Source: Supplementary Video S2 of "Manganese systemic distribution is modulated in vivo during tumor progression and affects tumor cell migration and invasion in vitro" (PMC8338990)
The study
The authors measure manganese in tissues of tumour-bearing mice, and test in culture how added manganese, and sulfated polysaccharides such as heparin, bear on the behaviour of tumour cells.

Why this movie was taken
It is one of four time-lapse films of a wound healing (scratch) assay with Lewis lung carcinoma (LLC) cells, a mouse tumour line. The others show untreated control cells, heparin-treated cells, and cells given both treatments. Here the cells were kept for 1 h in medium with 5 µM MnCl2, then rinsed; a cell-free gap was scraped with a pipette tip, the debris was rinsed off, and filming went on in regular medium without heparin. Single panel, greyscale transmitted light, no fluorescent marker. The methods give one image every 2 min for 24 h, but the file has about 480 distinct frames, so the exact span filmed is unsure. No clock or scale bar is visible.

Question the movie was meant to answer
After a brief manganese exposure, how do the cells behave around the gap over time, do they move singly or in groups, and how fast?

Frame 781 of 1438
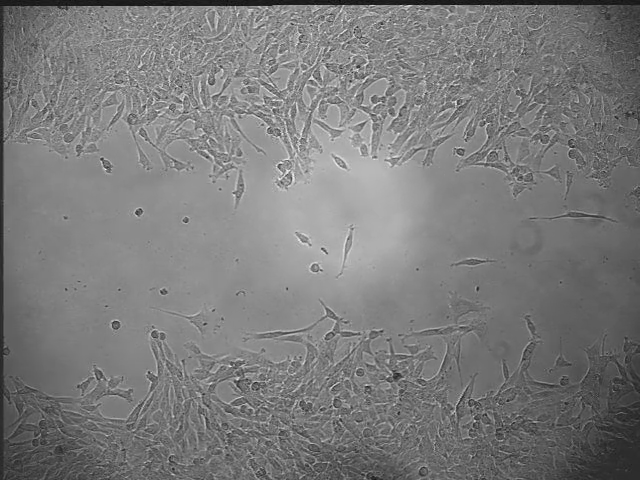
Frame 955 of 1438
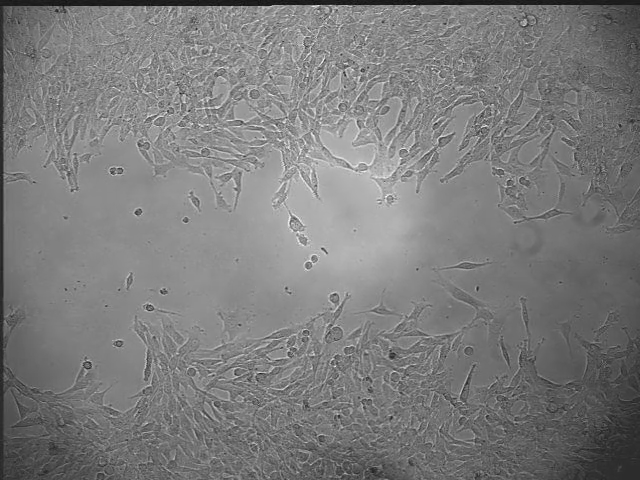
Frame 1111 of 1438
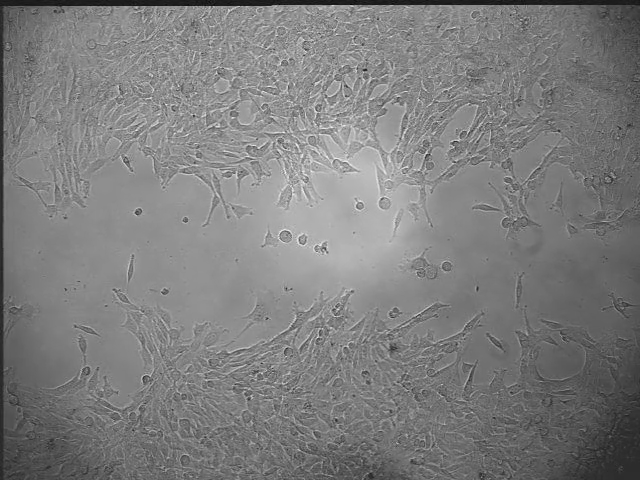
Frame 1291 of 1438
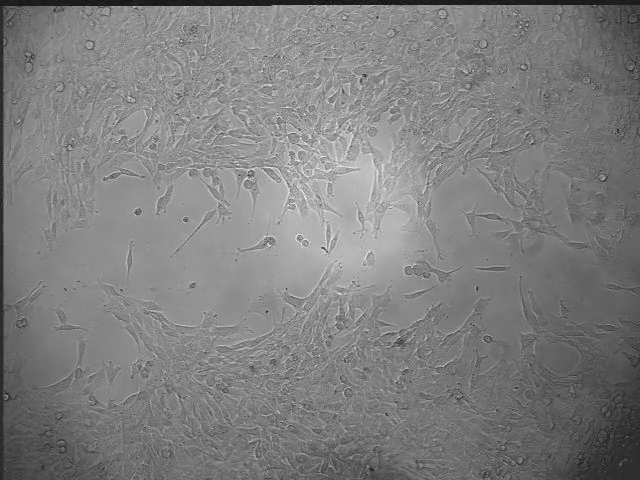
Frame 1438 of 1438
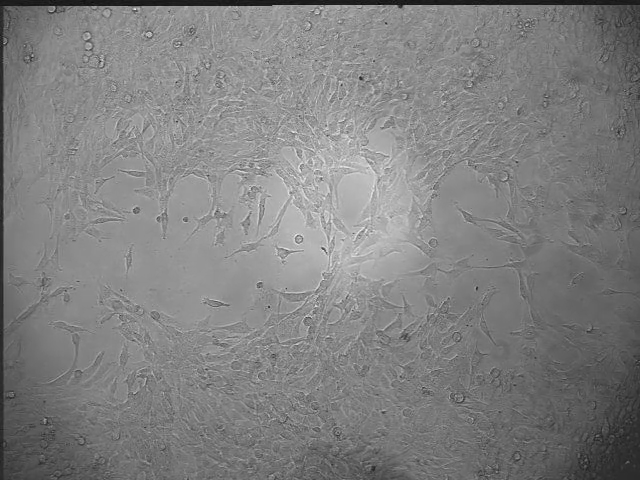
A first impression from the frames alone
Upper-front cells lie along the wound edge in a taut-looking band, and that stretch of front stops advancing. Seen: up to about frame 822 many cells here point into the gap. From about 904 a band of long, closely parallel cells lies along the edge. By 1191 to 1314 the band has an almost straight lower border with only thin fingers hanging from it. In the close-ups this border hardly moves from about 1109 to the end, while the centre bridges. Inference: lateral tension toward the central bundle, or a supracellular actomyosin cable, may align these cells and hold the front back. The notes record a general late slowing and some lower-front cells lying along the gap, but not this band. Established: edge cables and tension-driven alignment occur in other wounded sheets; they are not known for these cells.

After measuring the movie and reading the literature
Edge-parallel tumour cells where the front stalls
In one stretch of one scratch-wound edge, spindle-shaped tumour cells came to lie side by side along the edge and the solid sheet there stopped advancing, but stretches with such alignment stalled no more often than stretches without it, so there is no good evidence that the band holds the front back.

What could not be tested comes first. No film here shows actin, myosin or a cut, so tension in the band is untested. The test that could be run came out against a restraining band: of 30 stretches along both fronts, 3 of 9 edge-parallel and 7 of 21 other stretches stalled.

What is seen. Between two upper bundles of Lewis lung carcinoma cells, left of centre, cells come to lie along the wound. Edge-parallel order rises from about zero at frame 772 to 0.44 at 934 and stays near 0.4, while the left part of the same front turns into the gap. The lower border becomes almost straight by 1192-1315, with a few fingers hanging from it, then breaks into arches. The solid edge slows from 17-29 px per 100 frames (780-900) to about 2.5 (1110-1330). Debris is stationary. The first reader's description is correct, with one refinement: the continuous sheet halts while fingers and single cells keep leaving it. It is one stretch in one of four films.

How the band forms. At frames 700-860 at least three elongated cells reach sideways into a bay between the bundles and end up in the band. The edge at x=250 jumps from about y115 to 165, and flow there is rightward until about 870, then ceases. Alignment appeared while the edge moved fastest.

Does the band hold the front back? The order of events fits, and late flow within the band is low. But the right part of the upper front stalls with no preferred orientation. Order and later advance are negatively related on the upper front and positively on the lower. Finer, non-independent samples show a weak negative link here and in the control, none with heparin or with both treatments. Tracing of the lower front is noisy.

Explanation. A notch is filled sideways by spindle cells, which then move little outward; slowing also occurs elsewhere along the front. That cells move along their long axis is an inference. In epithelia, cables speed concave edges and give no forward force on flat ones (PMC4510701); here bays lag.

Other films. Short edge-parallel patches occur in 3 of 3, a straight band in none.

Source. The paper reports closure, collective events and leader speed, and prints this film in Fig. 4c, but describes neither edge alignment nor local stalling. Its actin images, Figs. 7 and S5, show no wound edge. The pattern is real and unreported, but it is a single local case of ordinary behaviour. Labelling myosin and cutting the band would decide.

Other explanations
1. Lateral tension or a supracellular actomyosin cable holds the front back (about 12%). Not testable here. For: straight border, arches between finger roots, alignment before stop, low late flow in the band. Against: 3 of 9 aligned versus 7 of 21 other stretches stall; order and later advance have opposite signs on the two fronts (upper rho -0.36, matched by 3 of 14 circular shifts; lower +0.46, matched by 0 of 14; both together -0.13, p 0.49).

2. Alignment slows outward motion without a cable, because cells move along their long axis (about 30% that it contributes measurably). For: 50-px bins give a weak time-corrected link (main rho -0.14, p 0.02; control -0.19, p 0.003); late edge-parallel bins in this film advance a median 7.8 px per 60 kept frames, against 12 (unaligned) and 21 (outward, n=7); control 1.9, 5.9 and 12.4. Against: heparin -0.01, p 0.86; Mn + heparin -0.08, p 0.34; bins repeat the same places, so p values are optimistic; the coarser test shows nothing and the lower front points the other way.

3. A local substrate defect, or depletion of cells behind the front (about 10%). For: several bays stop near y175-185. Against: the left side passes this level; no visible mark. Not tested further.

4. Drift, focus or splicing (under 3%): debris stationary, no duplicates; contrast fades late but the edge stays visible by eye.

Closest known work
PMC4510701 (opened by passages), Gap geometry dictates epithelial closure efficiency. Same: actomyosin cables along wound edges, mechanical coupling of fingers to the neighbouring edge, cables resisting a leader, finger release on laser cutting. Differs: cohesive epithelium with labelled myosin; concave edges move FASTER there, while here bays between fingers lag; a cable on a flat edge is said to give no normal force. It cites Reffay 2014 on leader-driven fingers, not opened. What is left as new: only one example of an edge-parallel strip in LLC carcinoma cells, without mechanism.

Abstracts only: PMC4309897, cables closing non-adherent epithelial gaps; here the plate is adherent and fingers crawl. PMC10482382, crawling at convex fronts and actin cables at concave fronts. PMC8478414, confined rat fibroblasts align RADIALLY at a boundary, the opposite sense. PMC8887745, spheroid invasion favours radial over tangential collagen; the alignment is of matrix, not cells.

No paper on edge-parallel bands in LLC cells was found in eight searches.

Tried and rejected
First front traces bridged finger gaps and gave false advance; replaced by base-edge percentiles and kymographs. Orientation measured relative to the front mixed in fingers and hid the band; a fixed window and maps recovered it. One flow run gave no output and was redone with a synthetic check. Not supported: that band alignment explains the stall, and that edge-parallel patches are special to manganese (the control's large early patches lie along the image border and are unreliable). Base-edge values where the gap has closed late, and negative lower-front advances, are unreliable. A formal count of all cells entering the notch was not made.

